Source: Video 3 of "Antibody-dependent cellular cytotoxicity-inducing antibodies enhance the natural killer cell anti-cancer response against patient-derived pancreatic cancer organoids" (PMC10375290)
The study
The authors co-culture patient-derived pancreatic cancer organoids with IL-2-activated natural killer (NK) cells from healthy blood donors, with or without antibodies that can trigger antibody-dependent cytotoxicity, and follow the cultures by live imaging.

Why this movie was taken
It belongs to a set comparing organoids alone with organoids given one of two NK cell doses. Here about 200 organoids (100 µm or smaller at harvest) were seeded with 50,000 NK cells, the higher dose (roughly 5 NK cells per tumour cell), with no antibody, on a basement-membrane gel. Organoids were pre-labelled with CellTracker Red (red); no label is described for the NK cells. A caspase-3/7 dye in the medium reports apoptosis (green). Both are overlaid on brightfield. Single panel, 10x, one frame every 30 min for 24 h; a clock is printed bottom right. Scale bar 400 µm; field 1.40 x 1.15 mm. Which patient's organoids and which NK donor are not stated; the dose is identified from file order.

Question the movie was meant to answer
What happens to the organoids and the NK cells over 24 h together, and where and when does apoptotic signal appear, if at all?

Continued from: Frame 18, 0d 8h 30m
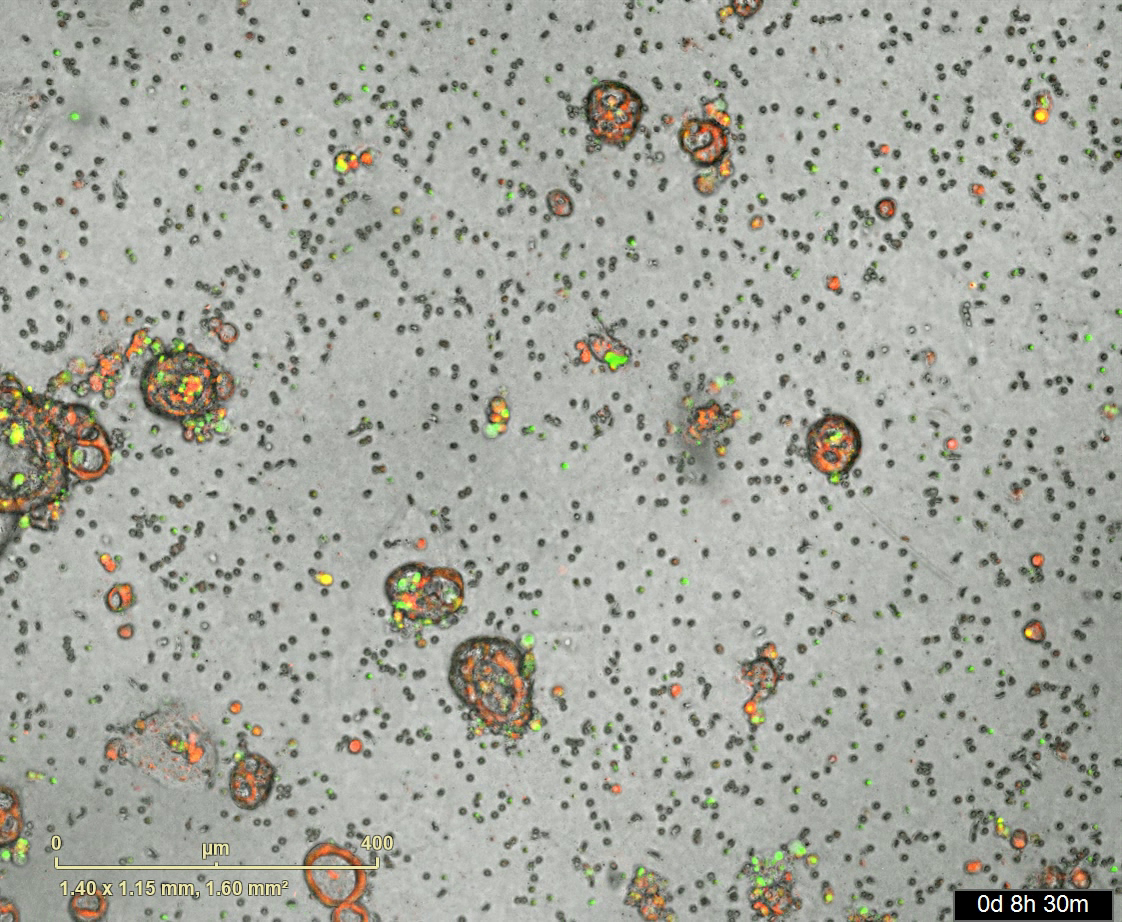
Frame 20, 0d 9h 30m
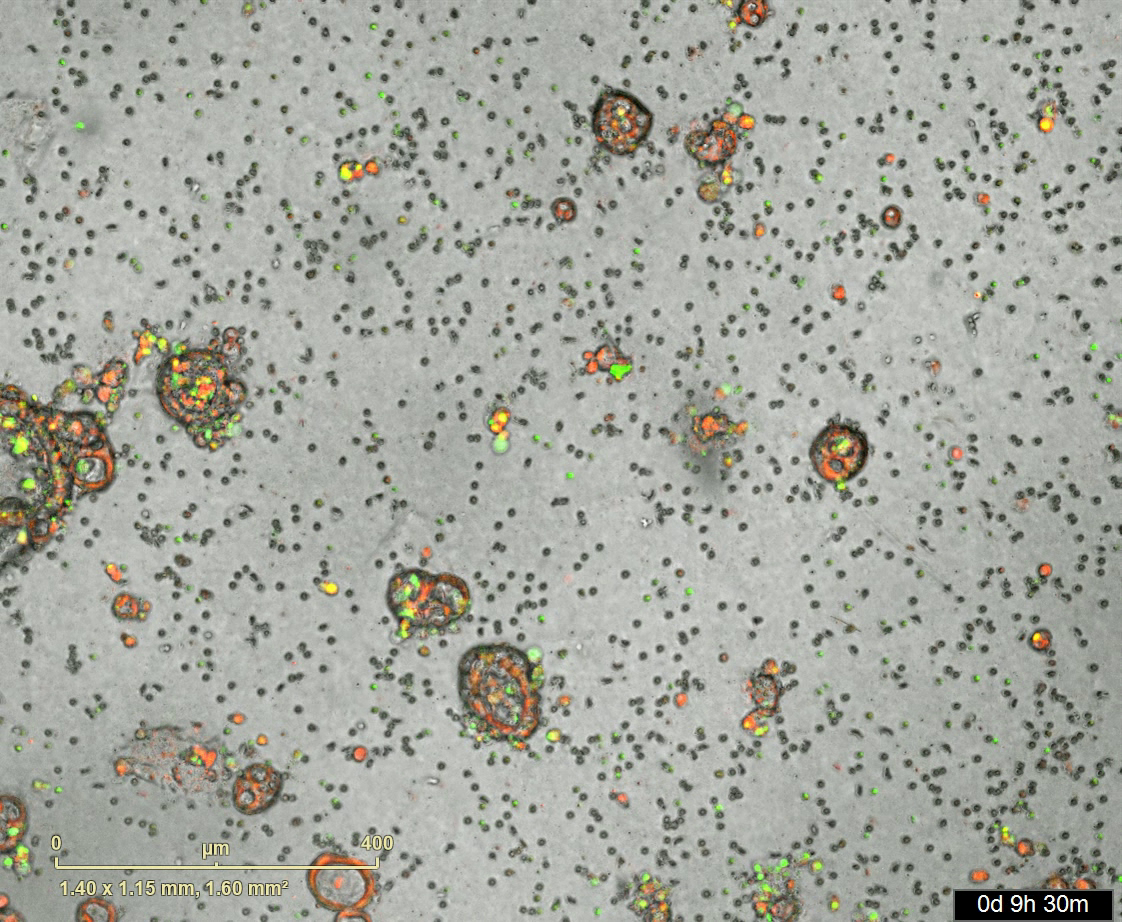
Organoids are now pinching off groups of cells while the rest keeps a wall. The organoid near the top, which had already shed caspase-3/7-positive lobes, keeps a smooth wall around a curved lumen through 9h. By 9h 30m its outline turns irregular as a CellTracker-bright group bulges from one side and the lumen narrows. Neither part gains much caspase signal, so this separation, like its earlier lobes, starts before strong apoptosis; a turn could exaggerate the change. A small ring-shaped organoid at the left does the same on a smaller scale: rounded CellTracker-positive cells, some with a trace of caspase signal, bulge from its side by 9h to 9h 30m while the rest stays compact. Extrusion of a few compromised cells would explain both.

The largest whole organoid roughens as rounded cells crowd its right and lower rim, while caspase signal remains scattered inside. The right-hand organoid keeps its internal caspase spot and intact outline. Thin-walled organoids near the bottom remain whole, so vulnerability differs between organoids. NK cells stay mostly dispersed, leaving their contribution unresolved.

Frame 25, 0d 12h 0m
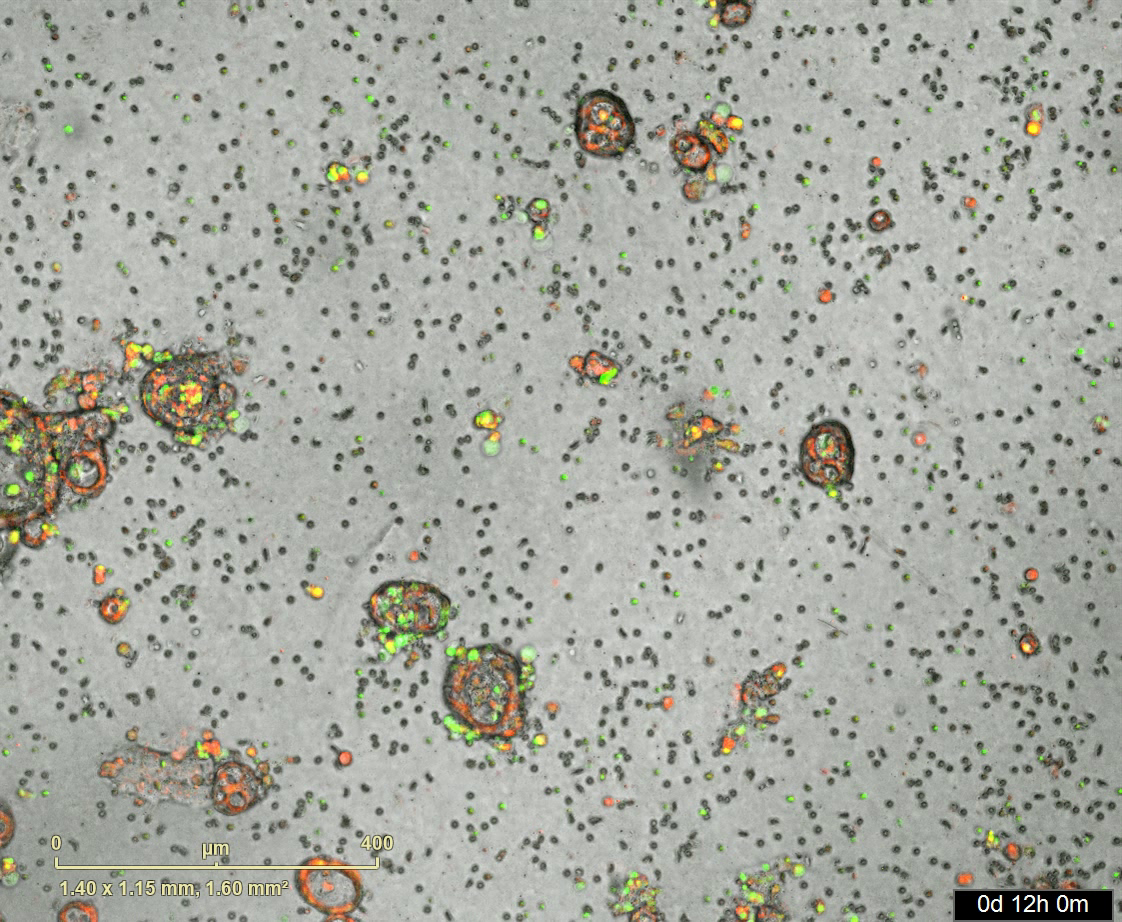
Apoptosis now concentrates at the rims of the two-lobed organoid and the dense granular one below it, and caspase-3/7-positive area across the field has roughly tripled since 2h. Round caspase-positive bodies multiply along the lower side of the two-lobed organoid by 11h to 11h 30m, as its cleft disappears, and from 11h 30m they also stud its neighbour's upper rim. Attack from outside would fit, but so would extrusion from within. Both organoids have CellTracker-positive walls, yet many of the bodies carry little of that dye, so they may be dying NK cells or tumour cells that have lost it.

Small organoids shed cells or break up. A ring-like one at upper centre releases blebbing caspase-positive cells from 10h 30m while its walled body persists, and the left ring carries caspase-positive cells on its side. The elongated one at lower right instead loosens from about 10h 30m into a string of pieces, gaining most of its caspase signal afterward. The largest whole organoid's upper rim disperses into debris while a walled body persists.

Near the top, the group that bulged at 9h 30m separates and then gains caspase signal, while the parent closes into a compact walled body. The thin-walled and right-hand organoids stay intact, and most NK cells remain dispersed.

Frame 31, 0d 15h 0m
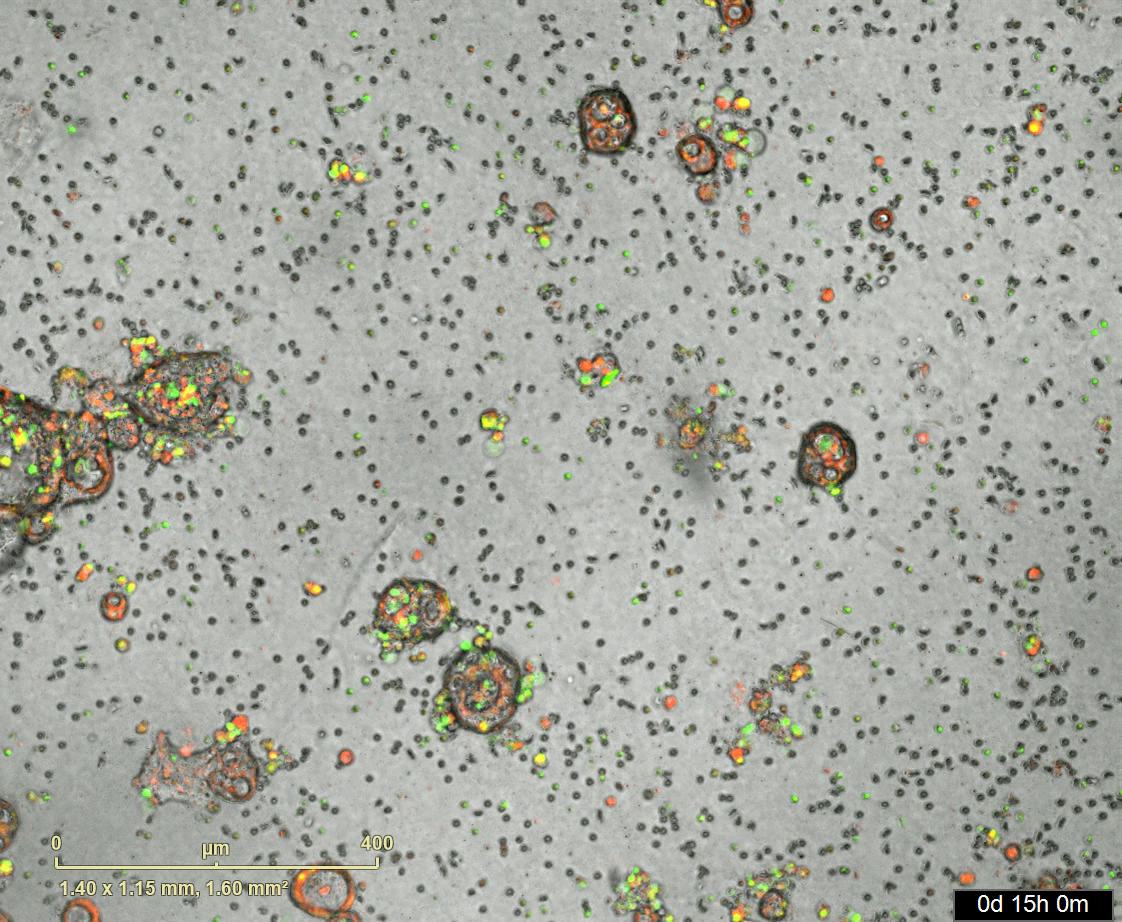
Apoptosis is no longer gaining ground overall: after its earlier rise, caspase-3/7-positive area stays roughly level from 12h to 15h. New deaths may be slowing, or balanced by fading and loss of old signal. They still occur locally. A small organoid at far right, which long held one caspase-positive spot, lights up broadly at 12h 30m with NK-sized cells close by and sheds caspase-positive blebs by 13h 30m. The compact cluster in mid-field separates into rounded cells by 15h.

The largest whole organoid loses its round wall. A pointed granular fringe extends from its upper right by 13h, and by 15h it is a broad oval tapering to one side around scattered caspase-positive bodies, through shedding, spreading or both. The dense granular organoid instead rounds up: its pointed corner gives way to a concentric wall between 14h and 15h, with caspase-positive bodies left at the rim, favouring reshaping around shed or attached dead cells. Near the top, the walled body persists while a shed neighbour balloons into a pale ghost, probably secondary necrosis.

The pale sheet at lower left shortens from about 140 to 100 µm, gains angular corners and now adjoins its walled neighbour. Attached, contractile cells would retract this way, though the neighbour might be pulling. A caspase-positive patch brightens in the wall of the thin-walled cyst at the bottom edge. NK cells remain mostly dispersed.

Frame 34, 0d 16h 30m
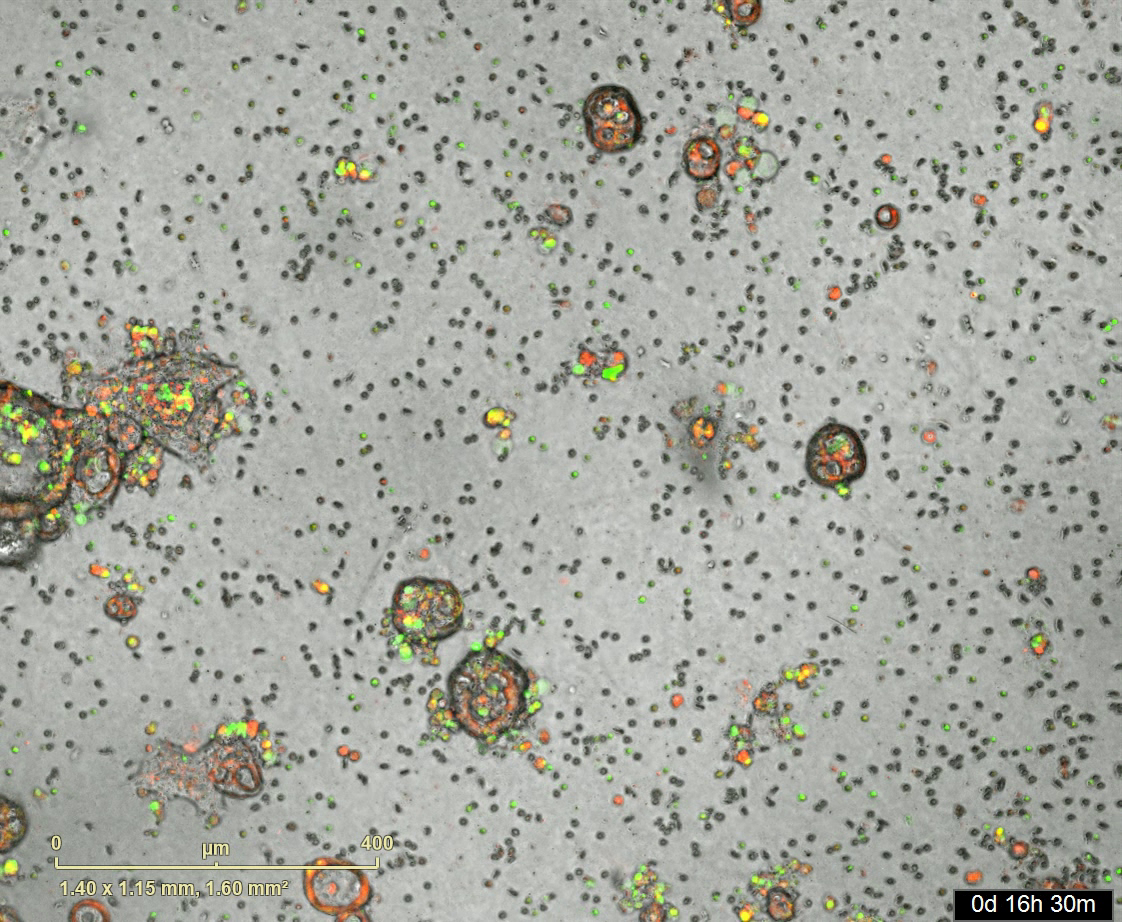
The largest whole organoid is flattening onto its substrate instead of simply crumbling. Its granular oval body at 15h broadens step by step, and by 16h to 16h 30m it is a thin, angular sheet with pointed corners and a sharp lower-right edge, while the caspase-3/7-positive core stays put. Dead debris would scatter or round up, so the straight, tapered margins suggest that surviving tumour cells are adhering and pulling outward, probably through integrins and actomyosin, around a dead core. A deflating lumen could contribute. The older pale sheet at lower left shows a similar angular form.

The two-lobed organoid does the reverse: its rim smooths and rounds as caspase-positive bodies gather at its lower left, fitting extrusion and compaction. The pale sheet's walled neighbour has caspase-positive bodies along its upper rim by 16h. At the left edge, the large cyst keeps a thick wall around several caspase-positive bodies, so its dying cells stay enclosed. The right-hand organoid stays intact, and NK cells show no new gathering.

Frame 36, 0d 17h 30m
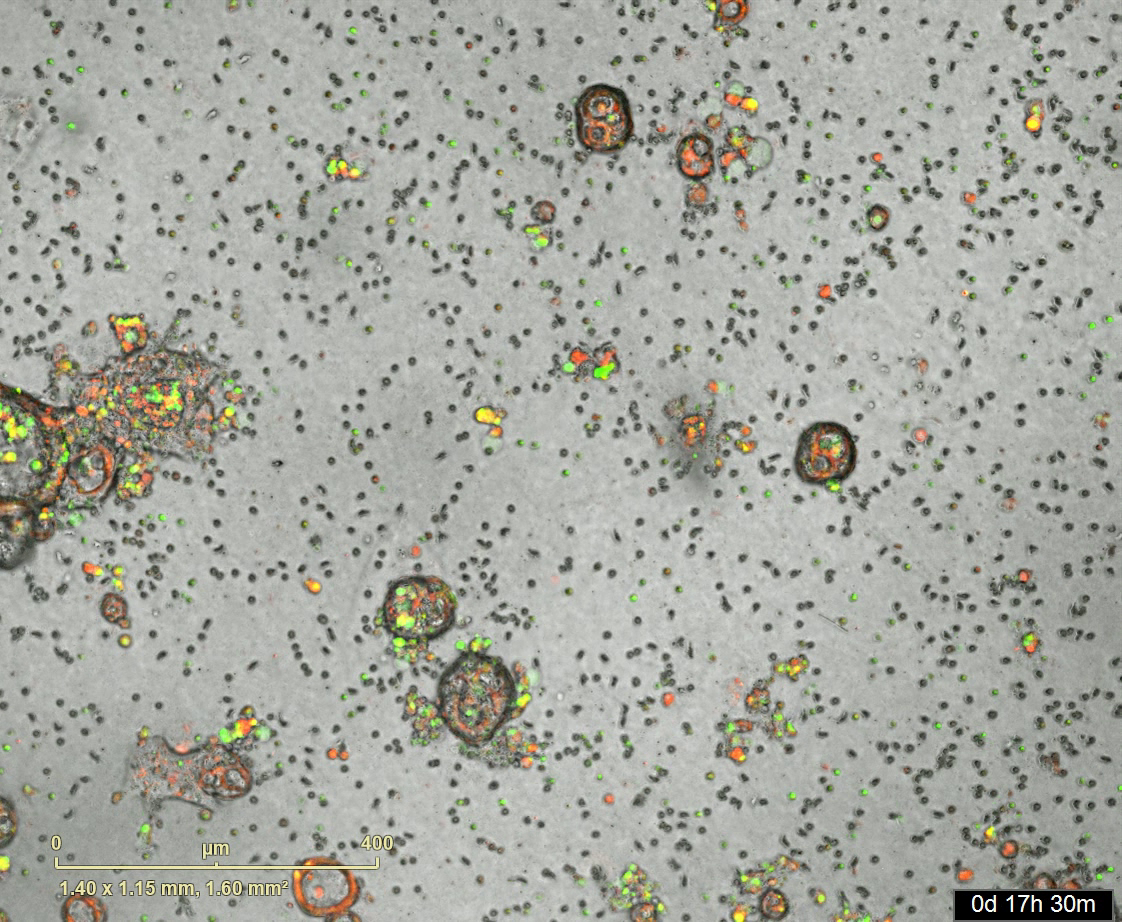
The pale sheet and its walled neighbour now look like one body. A dark outline runs around both, while the neighbour keeps two CellTracker-lined lumens, and the caspase-3/7-positive bodies that sat on its upper rim form a separate cluster outside. The two epithelia may have joined, or the sheet may pass beneath its neighbour. The sheet's edges bow inward between pointed corners, as expected when attached cells pull against anchorage points, so this further favours living, contractile epithelium over lysed debris. The largest organoid's sheet stays spread but loses its sharp lower-right edge and turns ragged and granular, suggesting partial retraction or local death around its persistent caspase-positive core.

Apoptosis also reaches a tiny walled organoid at upper right. Its CellTracker ring dims by 17h, and a caspase-positive centre appears by 17h 30m with the outline intact, so this death is internal; a few NK-sized cells lie nearby, without crowding it. A granular apron widens below the dense organoid, which could be shed fragments or spreading cells. The right-hand organoid holds, and NK cells remain dispersed.

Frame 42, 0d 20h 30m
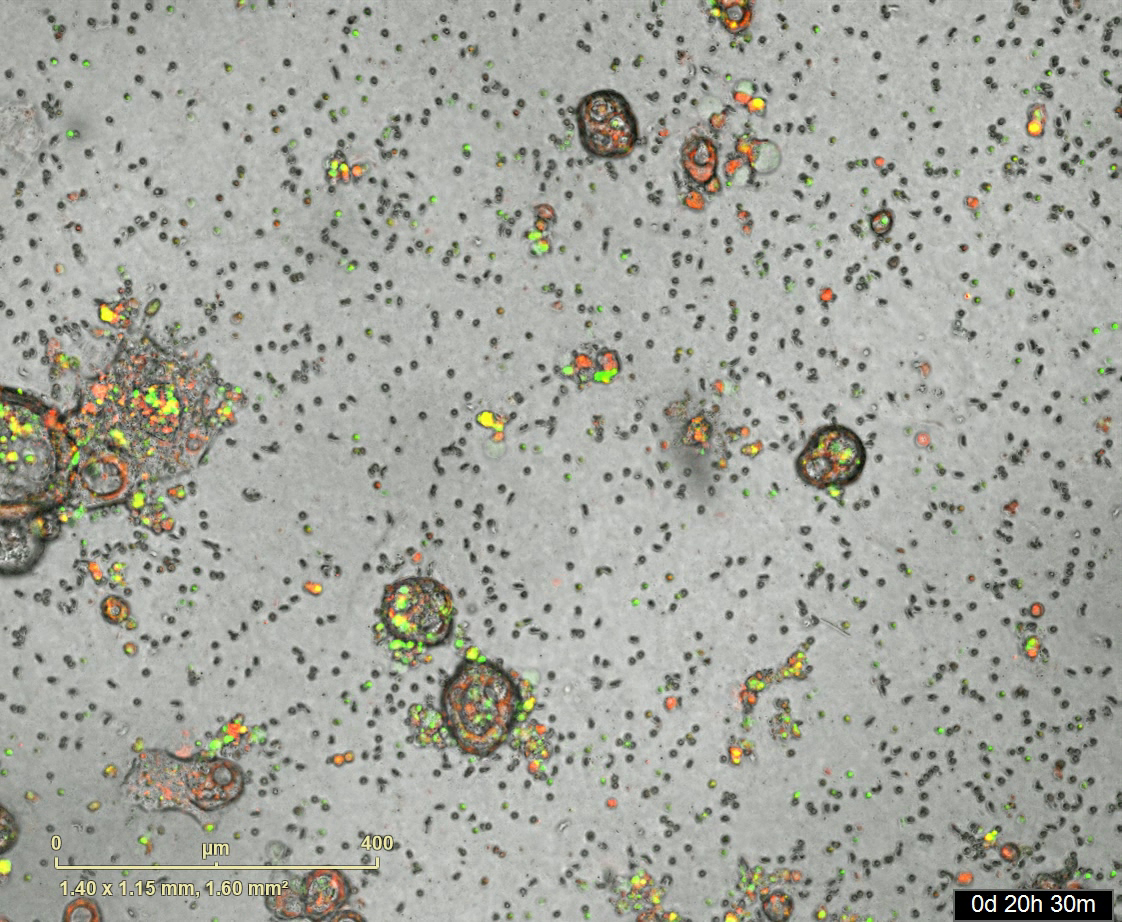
A thin-walled cyst at the bottom edge now gives way after holding most of the day. It keeps one large CellTracker-positive ring through 18h 30m, with a caspase-3/7-positive patch in one part of its wall. By 19h the wall has folded inward at that part, and by 20h 30m the cyst is much smaller with little open lumen. Local apoptosis thus preceded the collapse, and a leak at the dying cells would explain it, although a turn or refolding could contribute. Adjoining smaller walled lobes persist to 20h 30m.

The right-hand organoid instead swells slightly and becomes lopsided while its internal caspase-positive area roughly doubles between 17h and 18h 30m. Its dark rim holds, so dying cells are probably retained inside. The tiny walled organoid likewise keeps its caspase-positive centre, whereas the loosened cluster at lower right becomes a caspase-positive string.

The largest organoid's sheet broadens downward again, consistent with living cells re-spreading around the dead core. The pale sheet and its walled neighbour stay one body, within which one rounded lumen becomes prominent, so part of this epithelium probably remains sealed and able to hold fluid. NK cells still show no mass gathering.

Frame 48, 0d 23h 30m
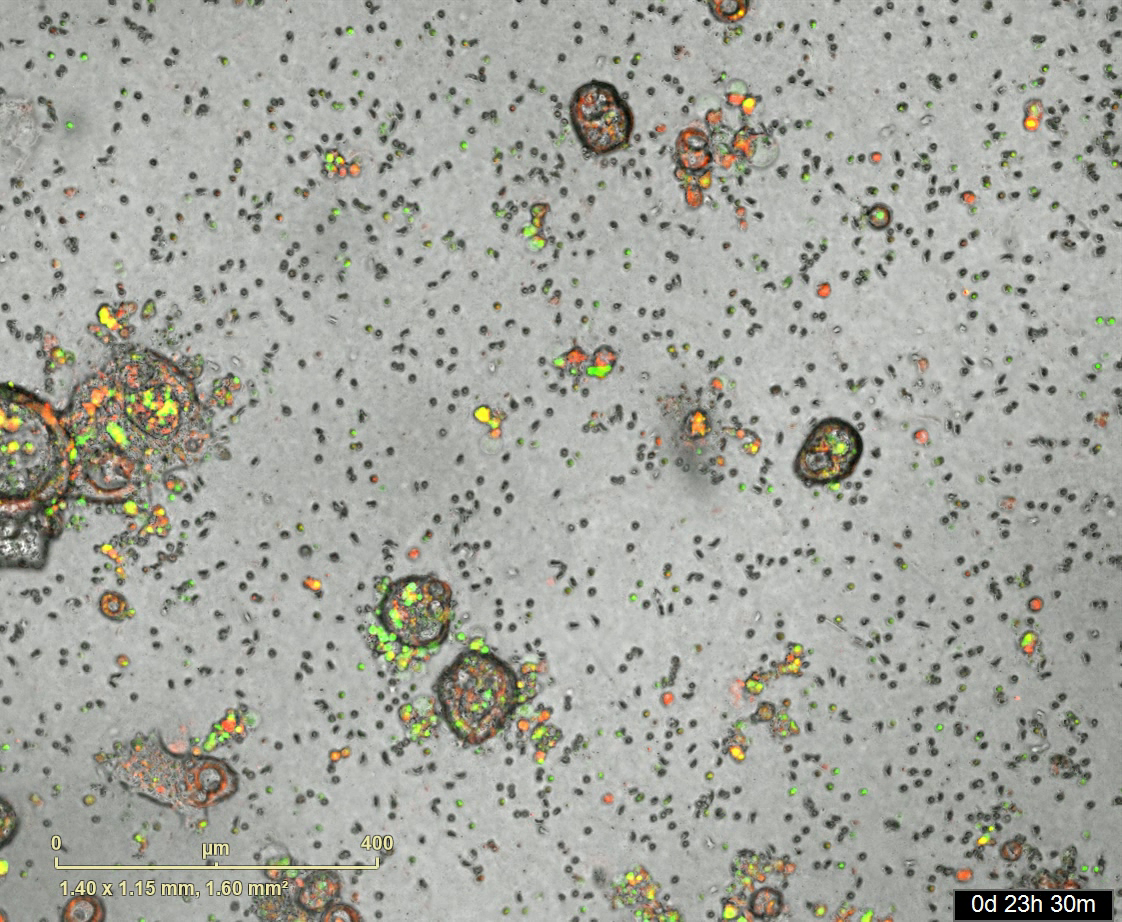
The surviving tumour cells of the largest organoid keep remodelling their spread margin. Its upper edge domes by 22h, is angular again by 23h, and at 23h 30m a curved dark edge runs along its upper right. An inner contour around the caspase-3/7-positive core persists through these changes, so the dead cells stay grouped inside a moving rim. Rounding and re-spreading within an hour or so strengthen the case for living, contractile epithelium around dead cells, though a focus shift could exaggerate the dark edge.

Death continues locally. Caspase-positive bodies thicken along the lower left of the two-lobed organoid, still fitting extruded cells or dying attached NK cells. The dense organoid stays angular and its concentric wall becomes less clear, through contraction or turning. At the bottom edge, the collapsed cyst and the walled lobes beside it turn granular with new caspase specks, so apoptosis now extends beyond the patch seen before the collapse.

The right-hand organoid keeps its rim around an internal caspase-positive patch. Most NK cells remain dispersed. After nearly a day killing is incomplete, and the NK share cannot be assigned from this culture alone.

